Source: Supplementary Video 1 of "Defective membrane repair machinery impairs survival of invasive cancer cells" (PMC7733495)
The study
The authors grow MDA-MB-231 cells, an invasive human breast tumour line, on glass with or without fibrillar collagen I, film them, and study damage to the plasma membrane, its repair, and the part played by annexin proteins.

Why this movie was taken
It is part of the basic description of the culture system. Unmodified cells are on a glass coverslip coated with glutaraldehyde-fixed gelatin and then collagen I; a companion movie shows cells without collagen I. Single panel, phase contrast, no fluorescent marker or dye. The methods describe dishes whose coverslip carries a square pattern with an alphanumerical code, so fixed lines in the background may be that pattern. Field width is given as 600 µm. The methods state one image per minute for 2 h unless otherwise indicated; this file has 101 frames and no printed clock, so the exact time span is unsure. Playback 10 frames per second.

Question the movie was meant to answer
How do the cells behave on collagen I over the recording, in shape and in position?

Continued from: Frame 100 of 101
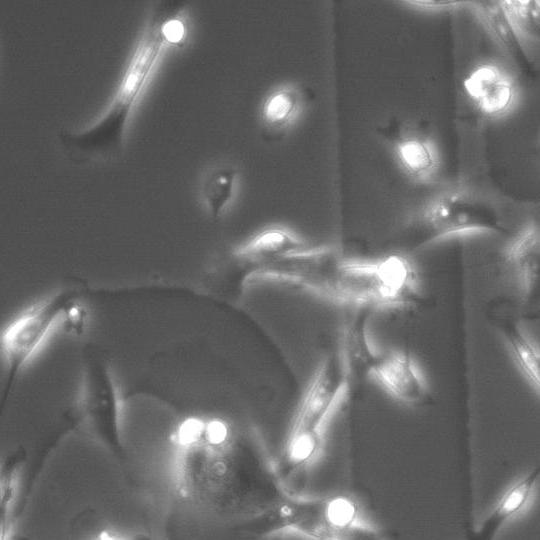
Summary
MDA-MB-231 cells on collagen I run a repeated shape cycle. A lamellipodium, presumably actin-driven, extends and grips, the body stretches as tension builds, and one end lets go. Protrusions grow over several frames, whereas release often takes a single frame step. The body then recoils toward the surviving adhesion, often rounds, and usually respreads.

Front-held release dominates early (frames 1–27). By frames 38–46 many rounded cells have respread and the central group has become a stretched network. Group arms collapse at 61–66, the group splits at 66–72, several members release together at 86–87, and its lower half recoils at 94–97. One cell reverses polarity at 72–80. Two divisions interrupt the cycle (frames 6–9 and 81–83). The second is in the outlier, spherical since about frame 30, so rounding has more than one cause.

Actomyosin tension and integrin release are inferred, because nothing is labelled. Times are frame numbers, and the last frame is blank. Sustained travel of about 4 µm per frame by one cell, against a mean near 0.6 µm/min for this line on plastic (PMC10752880), suggests intervals of several minutes, though single fast cells exceed a mean.

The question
On collagen I, most cells change shape repeatedly, alternating between spindle, fan-fronted, multipronged and round forms, and they move in bursts as well as by steady crawling. One cell shows most of the cycle: fan-fronted, crescent (9), spindle (20), sphere (22), three-pointed (46), sphere (53), spindle (61) and sphere (63). Another, carrying a round companion, crawls steadily behind a turning fan (about 23–72), then reverses. Not all movement is crawling: some round cells are pulled or carried. The large, flat cell stays nearly in place.

The movie answers the descriptive question clearly, but speeds only partly, because the interval is uncertain. In the companion movie without collagen I, most cells look round or disc-shaped and few are spindles, which fits a collagen effect; two single fields cannot prove it. Nor can this movie show whether membranes tear or are repaired. Sudden retraction is compatible with damage but does not demonstrate it.

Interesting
1. Group cells release together (86–87) and recoil as a unit (94–97), so contacts can outlast matrix grip and may pass load between cells. The recoil is clear; load transfer is moderately likely. Traction force microscopy with laser cutting of a linking strand would test it, alongside labelled adhesions and junction proteins.

2. The surviving adhesion often sets the next axis: a kept margin becomes a front in the former crescent cell (55–61), and an old tail becomes one in the companion-bearing cell (77–80). Adhesions may store polarity information through recoil. I am fairly confident of the pattern, less of the cause, since the surviving end may simply be a mechanical anchor. Paxillin and Rac activity reporters, with local adhesion disruption, would separate these.

3. A small round companion stays with one migrating cell for nearly the whole movie: it sits at that cell's end from frame 1, is left across a gap at about 53–64, and jumps back in one step (64–65). It could be a tethered daughter, a weakly attached neighbour or a dying cell. Prolonged association is clear, and an unseen tether likely; its identity is unknown. Lineage tracking, a membrane label and a viability dye would resolve it.

